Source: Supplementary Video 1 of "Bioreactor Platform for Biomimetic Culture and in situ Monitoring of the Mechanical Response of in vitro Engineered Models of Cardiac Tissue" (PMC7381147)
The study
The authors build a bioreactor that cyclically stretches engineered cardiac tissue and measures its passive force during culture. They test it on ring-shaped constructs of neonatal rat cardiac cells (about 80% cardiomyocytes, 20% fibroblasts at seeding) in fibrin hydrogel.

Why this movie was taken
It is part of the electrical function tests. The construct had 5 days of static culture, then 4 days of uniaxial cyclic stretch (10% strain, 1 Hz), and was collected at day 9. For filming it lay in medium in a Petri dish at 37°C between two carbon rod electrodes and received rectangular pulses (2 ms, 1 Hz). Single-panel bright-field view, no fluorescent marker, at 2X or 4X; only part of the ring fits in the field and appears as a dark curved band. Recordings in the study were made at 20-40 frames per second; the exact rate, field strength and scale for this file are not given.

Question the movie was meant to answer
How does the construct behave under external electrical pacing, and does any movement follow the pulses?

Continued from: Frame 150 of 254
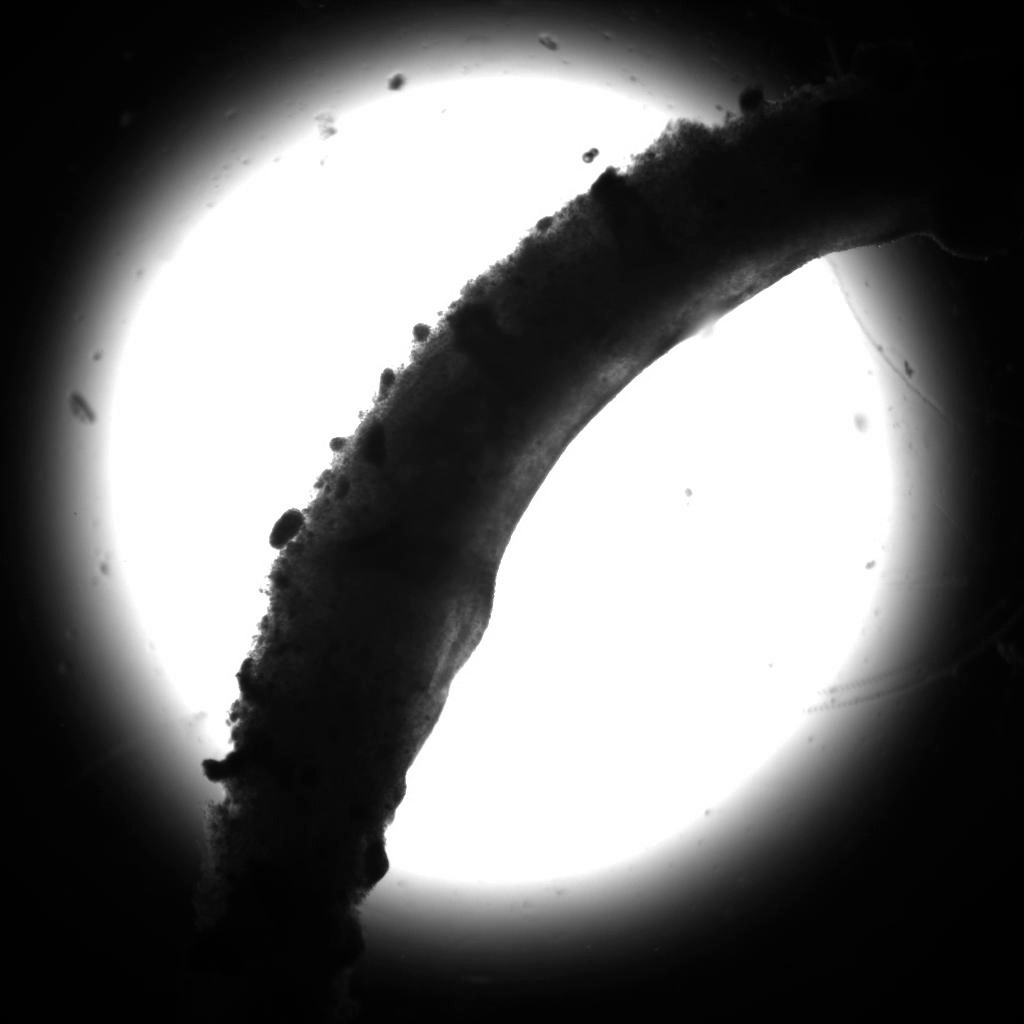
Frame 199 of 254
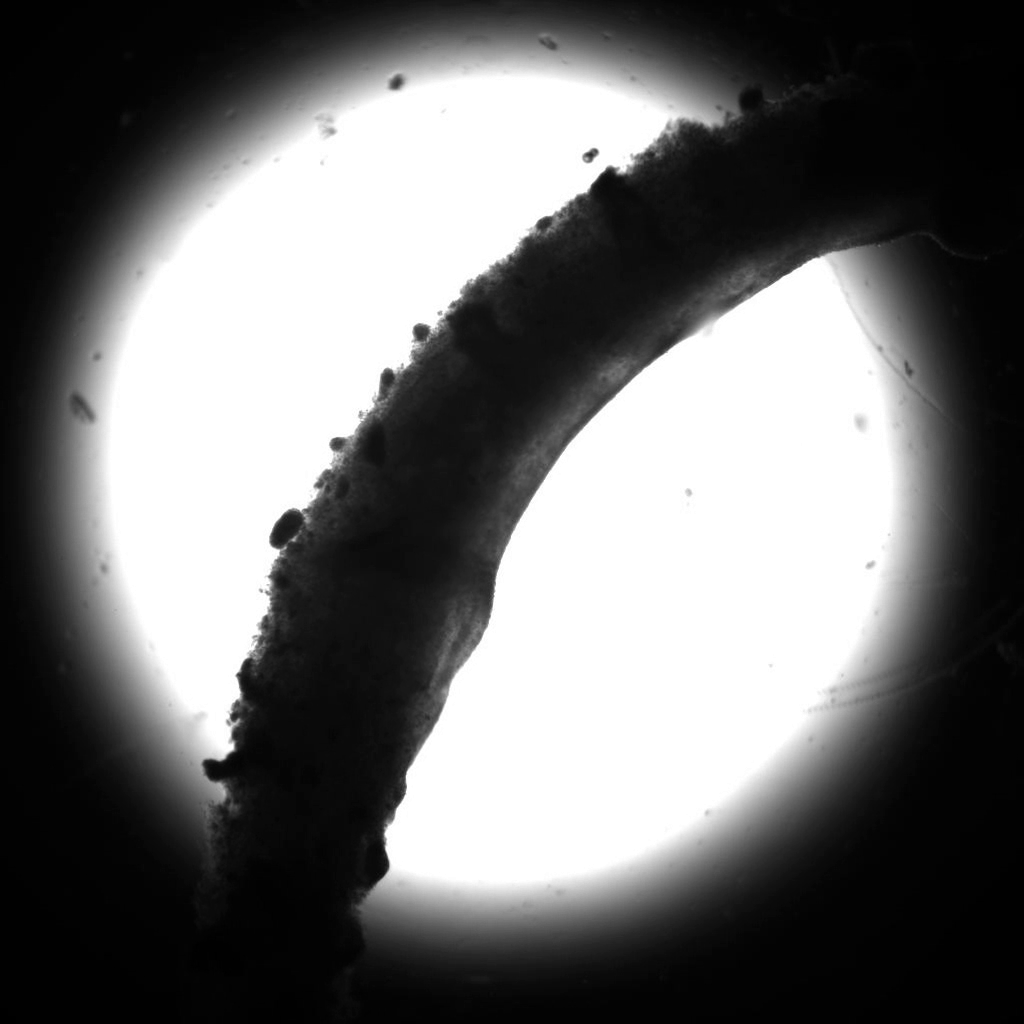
The construct contracts twice more, peaking near frames 169 and 193, so its cardiomyocytes show no visible fatigue or rising diastolic tension. After the first of these the arc finishes recoiling at about frame 177, then rests through frame 190. By frame 193 both ends have bent toward the central hole and the mid-outer clumps have moved outward. The bend is still clear at the rough end at frame 196, when the rest of the arc has swung outward, and it is mostly gone by frame 199, which closely matches the relaxing shape at frame 150.

The interval is again 24.7 frames. Spontaneous rhythms are usually less even: murine cardiomyocyte cultures show beat-rate variability like that of the heart (PMC9541716), and spontaneous rat fibrin tissues fire in bursts near 4.5 Hz separated by pauses of 30-40 s (PMC4160570). This steadiness favours pulse capture, though without a pulse marker it is not proof.

Each activation probably finds sodium channels recovered and calcium stores refilled, because the rough end's peak displacement stays within a few per cent of earlier beats.

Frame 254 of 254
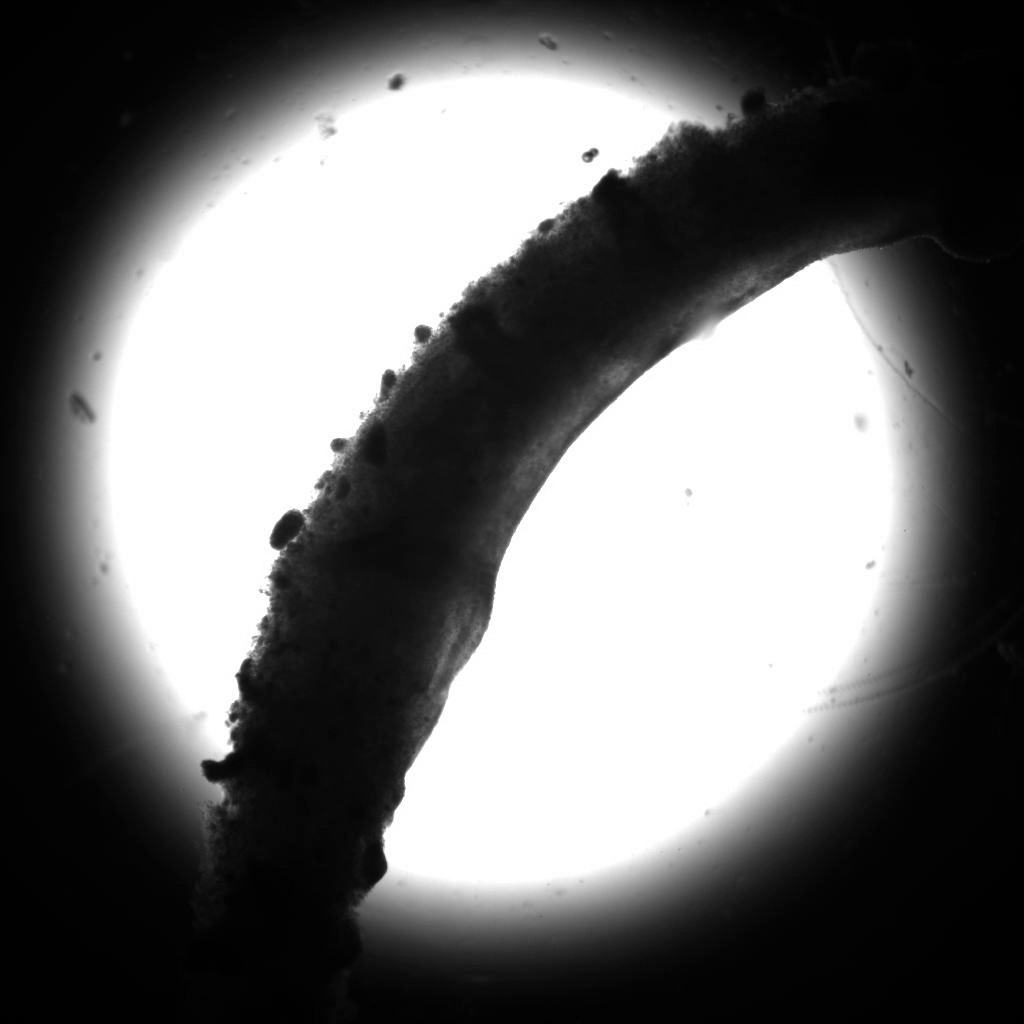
The construct completes two more twitches and returns to rest, so its cardiomyocytes are still cycling between calcium-driven shortening and relaxation as the movie ends. They peak near frames 218 and 243. Between them the arc is still from about frame 229 to 239. By frame 241 contraction is well under way, with both ends moving toward the central hole, and at frame 245 the rough end is still clearly inward. By then the other end has begun to swing back, and the clumps on the outer margin there have moved outward past their resting place. All of it reverses by about frame 253. Frame 254 looks more relaxed than frame 199 because it falls later after a peak, not because the tissue has lengthened.

The two ends therefore contract together but relax differently. The unanchored ring may partly be swinging or being dragged by tissue outside the field once the active pull fades.

The ten beats keep one interval throughout, 24.7 frames. That steadiness, without visible contracture, fits one response per pulse, but confirming capture needs a pulse marker or a change in pacing rate.

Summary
The construct behaves as a coupled, excitable tissue. Cardiomyocytes shorten together for a moment, and the fibrin and cell-made matrix carries their force along the band and helps restore its shape. Presumably each action potential raises cytosolic calcium to engage cross-bridges, and SERCA and sodium-calcium exchange then clear it; the movie shows only the resulting motion.

The movie begins in the tail of one beat and then shows ten complete twitches, peaking near frames 20, 45, 70, 95, 119, 144, 169, 193, 218 and 243. In each, both ends of the arc swing toward the central hole over about three frames. The rough end, by about 1% of the field width, recovers half its swing about three frames after its peak. The other end recoils past its resting place, and the middle of the arc and the outer margin toward that end swing outward, peaking one to four frames after the inward peak. All motion is over about 8 frames after the peak, and the band then rests for roughly half the cycle. The interval is 24.7 frames, or 0.6-1.2 s at the study's rates. Peak displacement of the rough end varies by only about 2% between beats, and resting shape is unchanged between the first and last rests, with no visible contracture, fatigue or matrix slippage.

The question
The movie answers this partly. It clearly shows that the construct moves by brief, repeated contractions, with no beat missing or extra. Their onsets fit a fixed interval to within a few hundredths of a frame, about a thousandth of the cycle. Murine cardiomyocyte cultures beating on their own show heart-like rate variability (PMC9541716), and spontaneous rat fibrin tissues fire in bursts near 4.5 Hz with pauses of 30-40 s (PMC4160570), so an external clock is much the likeliest timekeeper. If the file plays at just under 25 frames per second, the rhythm is 1 Hz, one response per pulse. Within the study's 20-40 frames per second, responding to every second pulse or twice per pulse would not fit. However, the frame rate of this file is unknown, no pulse is marked, and no unpaced period or change of pacing rate is shown. Capture is therefore strongly supported but not proven.

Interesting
First, the beat has two mechanical stages. The ends pull in together, and then, while the rough end is still returning, the rest of the arc swings outward past its resting place. I am confident of the sequence, which recurs in all ten beats, but not its cause. The unanchored ring may swing as tension falls, tissue outside the field may contract or relax later, or relaxation may be regionally uneven. Filming the whole ring with strain and voltage mapping could tell.

Second, the movement is mainly bending. The straight distance between the ends shrinks by about 1.6% along the inner margin but only about 0.3% along the outer, and the path along the outer clumps does not shorten. Stronger shortening on the inner side is possible, but simple bending by forces from outside the field would look similar. Confidence is moderate for the bending and low for its origin.

Third, the outer margin is ragged and clump-studded, and the inner margin is smooth along most of the arc but irregular beyond the fold. This suggests uneven compaction or cell survival. The functional link is speculative. Sections stained for α-actinin, connexin 43, vimentin and dead cells would test it.

